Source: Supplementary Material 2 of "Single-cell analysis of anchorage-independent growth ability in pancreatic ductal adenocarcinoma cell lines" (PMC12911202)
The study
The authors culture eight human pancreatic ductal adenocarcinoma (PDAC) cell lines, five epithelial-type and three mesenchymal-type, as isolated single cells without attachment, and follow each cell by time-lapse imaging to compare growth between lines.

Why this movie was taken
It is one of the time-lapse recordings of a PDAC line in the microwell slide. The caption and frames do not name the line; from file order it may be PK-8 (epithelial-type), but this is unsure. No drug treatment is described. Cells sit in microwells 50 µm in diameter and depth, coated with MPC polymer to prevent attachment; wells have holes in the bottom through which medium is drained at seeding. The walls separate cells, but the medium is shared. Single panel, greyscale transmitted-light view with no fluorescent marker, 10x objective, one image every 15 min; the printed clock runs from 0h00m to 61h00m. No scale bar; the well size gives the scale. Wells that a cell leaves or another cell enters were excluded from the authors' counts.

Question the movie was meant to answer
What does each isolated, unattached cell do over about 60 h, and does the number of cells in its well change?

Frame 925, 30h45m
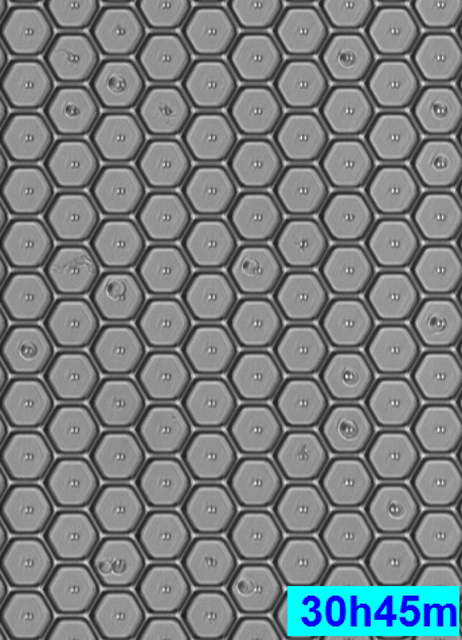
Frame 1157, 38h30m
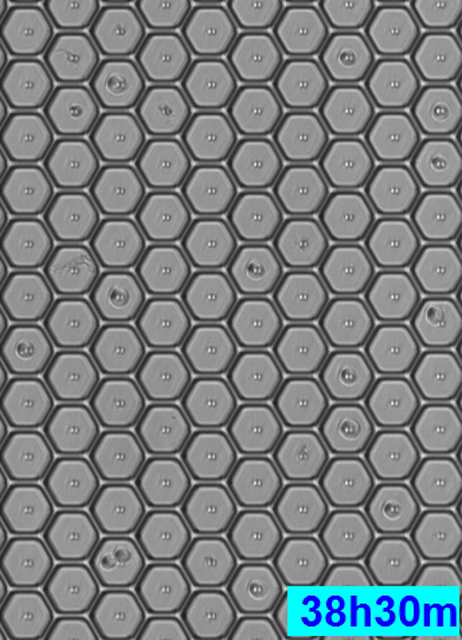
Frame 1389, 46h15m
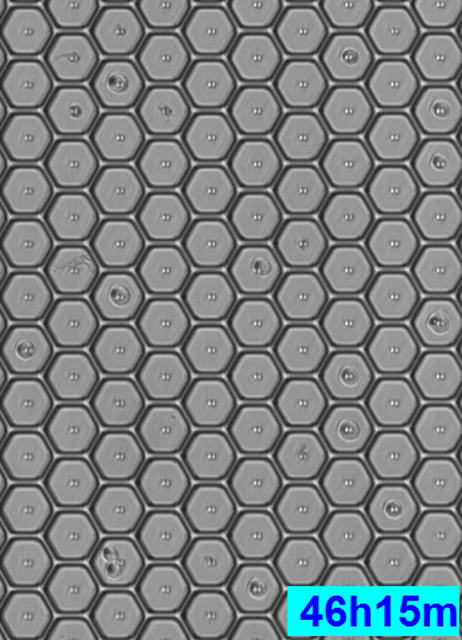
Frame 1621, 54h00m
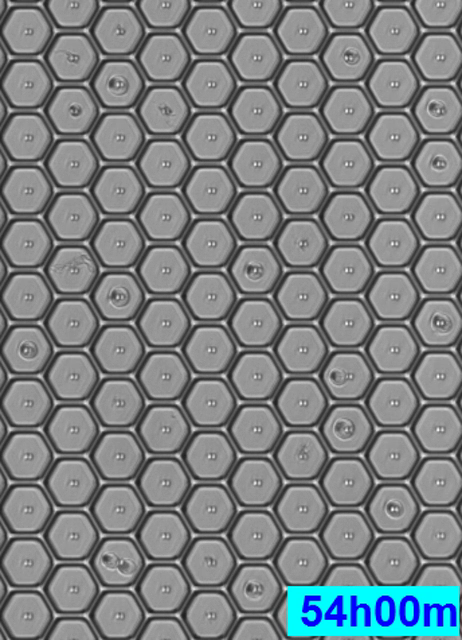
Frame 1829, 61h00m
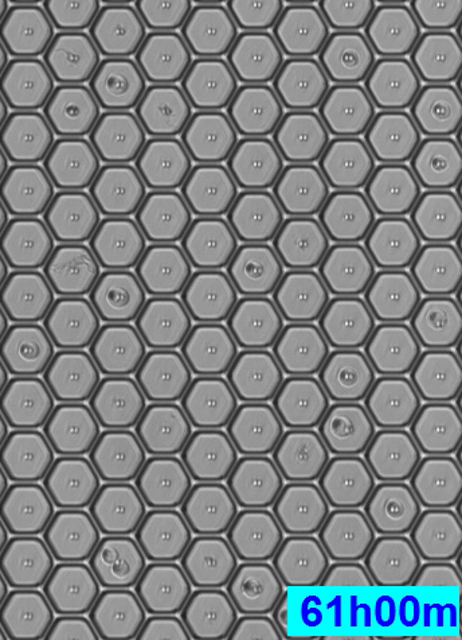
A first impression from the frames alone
Daughters stay joined but uncompacted as a dumbbell for at least 34 h. Seen: one sphere becomes two bodies between 26h30m and 26h45m. They stay in contact to 61h00m, still touching when off the drain holes, with a cleft visible throughout and no rounding into a common sphere. Established: in suspended fibroblasts abscission can stall without integrin signalling (PMC5058720), whereas strong cadherin junctions usually flatten the contact and compact the pair. Inference: an unsevered midbody fits a long-lived joined but cleft pair; a weak junction is the main alternative. If abscission failed, a count of two would overstate completed proliferation.

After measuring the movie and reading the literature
Floating sister cancer cells stay touching after division
One floating pancreatic cancer cell divided and its two daughters stayed together as a notched pair for about 34 hours; similar pairs occur in three of the paper's five other movies I opened, and the pictures cannot tell whether the daughters were fully cut apart.

What cannot be tested comes first: whether the daughters were fully cut apart. That needs a bridge or membrane marker, a cytoplasmic exchange test, or replating. None exists here.

What is seen is one pair. A PK-8 cell cultured alone without attachment is one sphere at 26.5 h and two bodies one 15-min step later. In 139 of 139 later time points a permissive mask finds one connected outline, with median aspect 1.65 against 1.20 before division and no drift toward a common sphere. Against this, a tighter mask split at 7 of 139 points; enlarged, all seven look touching, but a gap of a pixel or two cannot be excluded. A larger gap would be seen: a cell in MOESM9 visibly leaves its cluster.

The pattern is not special to this well. Notched pairs appear in 3 of 5 other movies (7 pairs, 6 lasting 16 h or more); pairs in the other two are more compact. Fig 1 of the source prints this very well and calls it two cells, without discussing contact or abscission.

The first reader's inference, an unsevered midbody, is not shown. Its precedent concerns non-transformed fibroblasts. The nearest paper, PMC6702736, shows both outcomes in suspension: non-transformed fibroblasts keep two joined lobes for 25 h, and RAS-active ones complete abscission yet often stay associated because they cannot crawl apart. Its authors needed septin staining and replating to tell these apart. In the arrested cells the midbody was gone by 3-4 h, leaving a septin-held bridge, so a 34 h midbody is a poor fit, though a bridge is not.

I favour two complete daughters held by adhesion (about 65%), with a persistent bridge second (about 22%). Adhesion without recent division is suggested by one MOESM7 well where three separate bodies come together within hours, although later loss of material there makes it imperfect evidence. Two three-cell wells form triangles that reopen. Against adhesion, PK-8 has the highest reported E-cadherin, which predicts compaction, and this pair did not compact; contact size also depends on cortical tension (abstract only).

That a two-body image does not prove completed division is a fair caution, but it applies to every pair in the study and is already recognised in the suspension-cytokinesis literature. What is left as new is the cell type and the longer time, from one well.

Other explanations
(a) Stalled abscission with a persistent bridge, about 22%. For: detached non-transformed BJ fibroblasts keep two joined lobes for 25 h (PMC6702736); one daughter sometimes tapers toward the contact (frames 1493-1589); no separation in 139 points. Against: that block is described in non-transformed cells and is lifted by active RAS; the midbody is gone there after 3-4 h and the remaining link is a septin-stabilised bridge, so a 34 h midbody as such is a poor fit. Tapering fits adhesion too. Not excluded. (b) Two complete cells merely confined together with negligible adhesion, about 10%. For: 50-um well and cells that tend to sit over the central holes; possible 1-2 px gaps. Against: the pair turns and moves off the holes without a clear gap. (c) A single lobed or partly re-fused cell, about 3%. Against: two outlines at every enlarged point and no re-rounding. (d) Compression, focus or drift artefact: excluded as the cause of the two bodies, which are seen over 139 distinct images.

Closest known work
Nearest: PMC6702736 (opened, passages read). Same: single cells filmed in suspension; two lobes stay joined (25 h in BJ), or, with active RAS, daughters complete abscission yet stay associated. Differs: fibroblasts, with ALIX/septin markers and replating. What is left as new: only the cell type (one PK-8 pair) and the longer time (34 h). PMC5058720 (opened, passages read): the first reader's source; non-transformed fibroblasts stall before ESCRT recruitment, scored over a few hours. PMC12191188 (opened): MSCs complete abscission in suspension and separate on replating. PMC10690954 (opened): same laboratory and lines; PK-8 aggregates begin to fuse at their surface after 5 h and have the highest E-cadherin; many cells, not a pair. PMC7990961 (opened): E-cadherin and vimentin in the eight lines. Not opened, abstract openings only: PMC3741384 and PMC5823655 (multilobular cells; tension-induced abscission), PMC3722483 (cadherins expand contacts partly by lowering cortical tension).

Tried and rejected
The first segmentation by local contrast included the well wall and was discarded; redone with empty-well templates and a tighter mask. The tight-mask undivided-cell figures include wall specks and were not used; the three-cell-well aspect values were not used because the masks are poor. In MOESM5 the tight mask split at 2 of 211 points (54.1, 60.3 h); these were not enlarged. The MOESM3, 8 and 9 pairs measured gave 0 splits in 203, 162, 161, 98 and 98 points, but with the same halo limit. Daughter volume was not attempted because of halo and focus. One search for PK-8 KRAS status gave nothing usable.

